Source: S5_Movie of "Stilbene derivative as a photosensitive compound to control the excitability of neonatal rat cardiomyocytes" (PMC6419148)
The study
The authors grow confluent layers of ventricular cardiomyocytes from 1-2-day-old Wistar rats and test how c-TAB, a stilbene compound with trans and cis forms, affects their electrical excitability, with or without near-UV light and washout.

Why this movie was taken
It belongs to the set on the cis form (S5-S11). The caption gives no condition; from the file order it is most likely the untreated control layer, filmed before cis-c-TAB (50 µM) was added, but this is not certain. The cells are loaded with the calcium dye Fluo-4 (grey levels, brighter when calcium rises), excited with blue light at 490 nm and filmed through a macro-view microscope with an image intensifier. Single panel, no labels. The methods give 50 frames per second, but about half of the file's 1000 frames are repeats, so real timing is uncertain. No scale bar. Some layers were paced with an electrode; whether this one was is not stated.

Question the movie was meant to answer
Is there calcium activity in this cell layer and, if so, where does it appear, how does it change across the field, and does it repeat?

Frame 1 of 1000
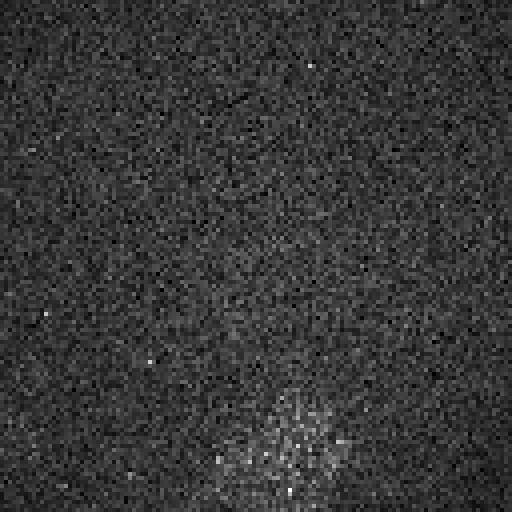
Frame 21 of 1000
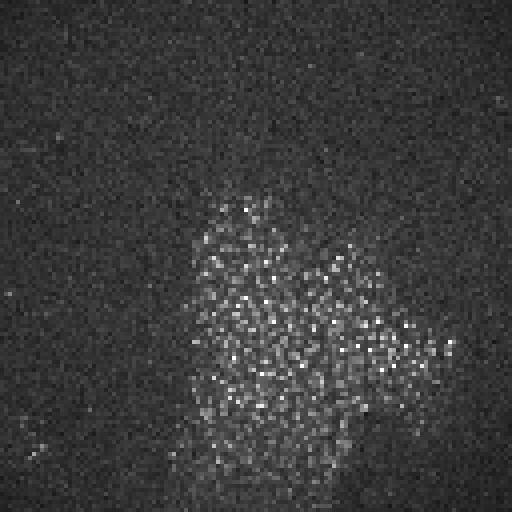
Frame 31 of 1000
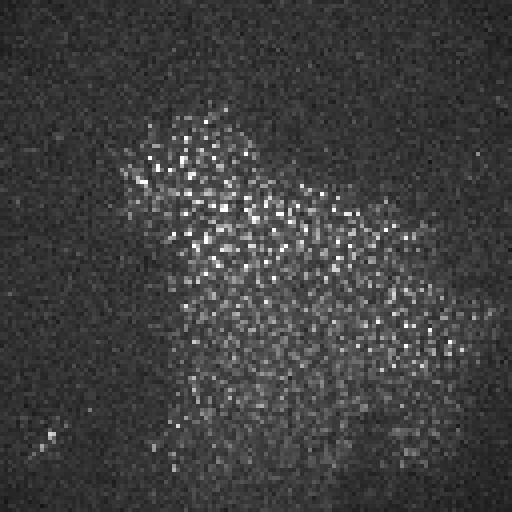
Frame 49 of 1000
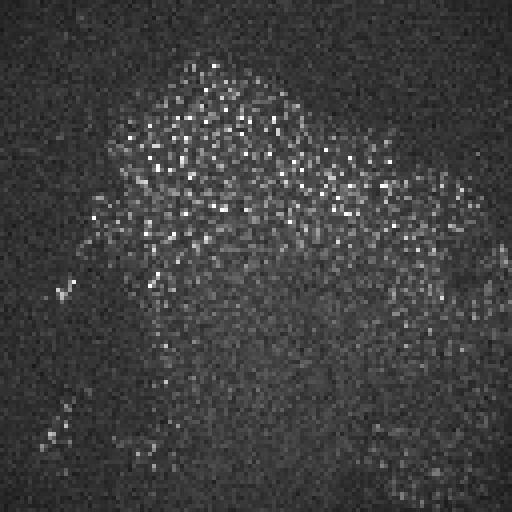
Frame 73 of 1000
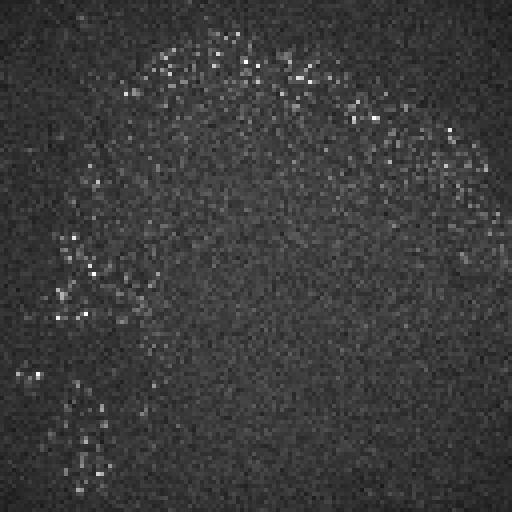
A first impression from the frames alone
A single-cell clock keeps about 150-frame timing through three passing waves (parasystole-like). Seen: the cell is bright in sampled frames 1, 143, 314, 457, 599, 770 (weakly) and 913, an average spacing of about 150 frames, and it never recruits the sheet. Three main waves pass nearby without an obvious shift of its schedule. Known: a protected pacemaker needs both exit block and entrance block. The notes discuss failure to drive the sheet; the unexplained part is that the sheet also fails to reset this cell. Inference: very weak coupling would give both. Sampling every 28 frames or so limits how precisely the regularity can be stated.

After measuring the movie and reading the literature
One heart cell ignores passing calcium waves
In a layer of rat heart cells crossed by slow waves of activity, one bright spot among wave-following cells kept flashing on its own steady rhythm without starting a wave or being clearly reset by one, and similar spots occur in two other movies, so it is most simply a cell not connected to the layer.

What cannot be tested here comes first: whether the spot is one cell, and whether it is joined to its neighbours. No stain, structure or perturbation of this spot is available.

What is seen is clear. In this untreated control layer (supplement) waves of calcium cross the field about every 330 file frames. At the left border of the conducting band one pixel fires six complete transients, at frames 130.5, 286.5, 430, 580.5, 737 and 893. Five measured intervals average 152.5 frames, SD 5.7, and no beat strays more than 5 frames from a straight-line clock. None of the six beats spreads. At wave 1 the pixel's change is no different from chance (-4.9 against -4.2, SD 5.0), while a pixel two away rises by 42. At wave 2 it beats on its own time about 20 frames after the last local followers. Wave 3 coincides with a scheduled beat, so 2 of 3 waves are informative, not three as first claimed.

One measurement goes against a perfectly undisturbed clock: the interval holding wave 2 is about 7% short, and (78,11) is also shortest there. To test this I applied one rule to four movies. It finds 2 clocks among 868 spots in S5, 5 of 841 in S7, 10 of 587 in S8 and 0 of 197 in S11, from two dishes. Over 62 wave-containing intervals, interval length does not depend on wave phase: slope -0.001, where full reset would give 1. The rule selects regular spots, so it is biased against large shifts; three S8 spots keep nearly constant wave phases and may be entrained; one S7 spot is doubtful. But S8 (93,46) and (96,32) keep time within 2% through 5 waves each.

The simplest reading is a self-beating myocyte with no effective connection to the layer (about 75%). Then 'exit block' and 'entrance block' are the same fact, lack of contact, and need no separate explanation. The first reader's very weak coupling remains possible but is not required, and 'parasystole-like' describes timing only.

The passages and figures examined in the source paper do not mention such spots. The nearest opened paper, PMC3338611, shows that non-contacting neonatal rat myocytes each oscillate on their own rhythm. PMC517946 shows that two such cells synchronise within 90 minutes of contact, so lasting independence points to absent contact. What is left as new is only the view of such clocks inside a layer, timed against passing waves: a new case of a known kind.

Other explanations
1. True or modulated parasystole, a weakly coupled pacemaker with entrance and exit block (about 15%). For: interval 2 is 7% short with wave 2 in it, and (78,11) is also shortest (148 against 156-160) in that interval. Against: no phase-dependent shift in 62 intervals, though a small one in this spot cannot be excluded with 2 informative waves.
2. Hidden 2:1 entrainment (about 3%). For: wave period is near twice the spot's; beats follow local waves 2 and 3 by 20 and 7 frames. Against: delays of 68, 20 and 7 drift steadily.
3. Part of a separate pathway or the left-hand cluster (about 4%). Against: only (78,11), 26 pixels away, has similar times, and its lead reverses from about +6-12 to -10 frames.
4. Camera, timebase or display artefact (about 3%). Against: six fast-rise, exponential-decay transients with spill; no drop signature. Smoothing in the file may blur rise times and could hide a drop made before it.

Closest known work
Nearest, opened: PMC3338611. Fluo-4 neonatal rat ventricular myocytes; non-contacting single cells oscillate each on their own rhythm while monolayers are coordinated. Left as new: such a clock seen inside a layer while waves pass within 2-3 pixels, with beat timing measured against them.
PMC4452796 (opened): neonatal rat monolayers; heterogeneous pacemaking of isolated cells called well established, and poor coupling said to reveal each cell's rhythm. No single non-entrained cell in the passages read.
PMC517946 (opened): two independently beating rat myocytes synchronise within 90 minutes of contact; the reverse case.
PMC12900431 (abstract only): phase resetting in human stem-cell cardiomyocyte spheroids.
PMC12666964 (abstract only): clinical parasystole with entrance block.
PMC12259345 (abstract only): model of reduced coupling amplifying cell variability.

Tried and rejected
Frame-drop explanation of the short interval: no jump in noise differences. Entrainment: delays drift. Shared pathway: one match only, its lag reverses. Phase-dependent nudging: five clocks gave -1.8% (SD 3.4%, n=10) against free SD 2.7% (n=14); the wider set gave slope -0.001 over 62 intervals. Finding the same spot in S7 or S6: no convincing registration (peak correlation 0.067 and 0.087), so identity across movies is untested. The looser scan of a check (750 of 767 S5 and 810 of 825 S7 spots near every wave) allows chance matches within 35 frames and contains false positives; it is not used as a rarity estimate. Phases in a check use a shifted window; those of checks were used instead.

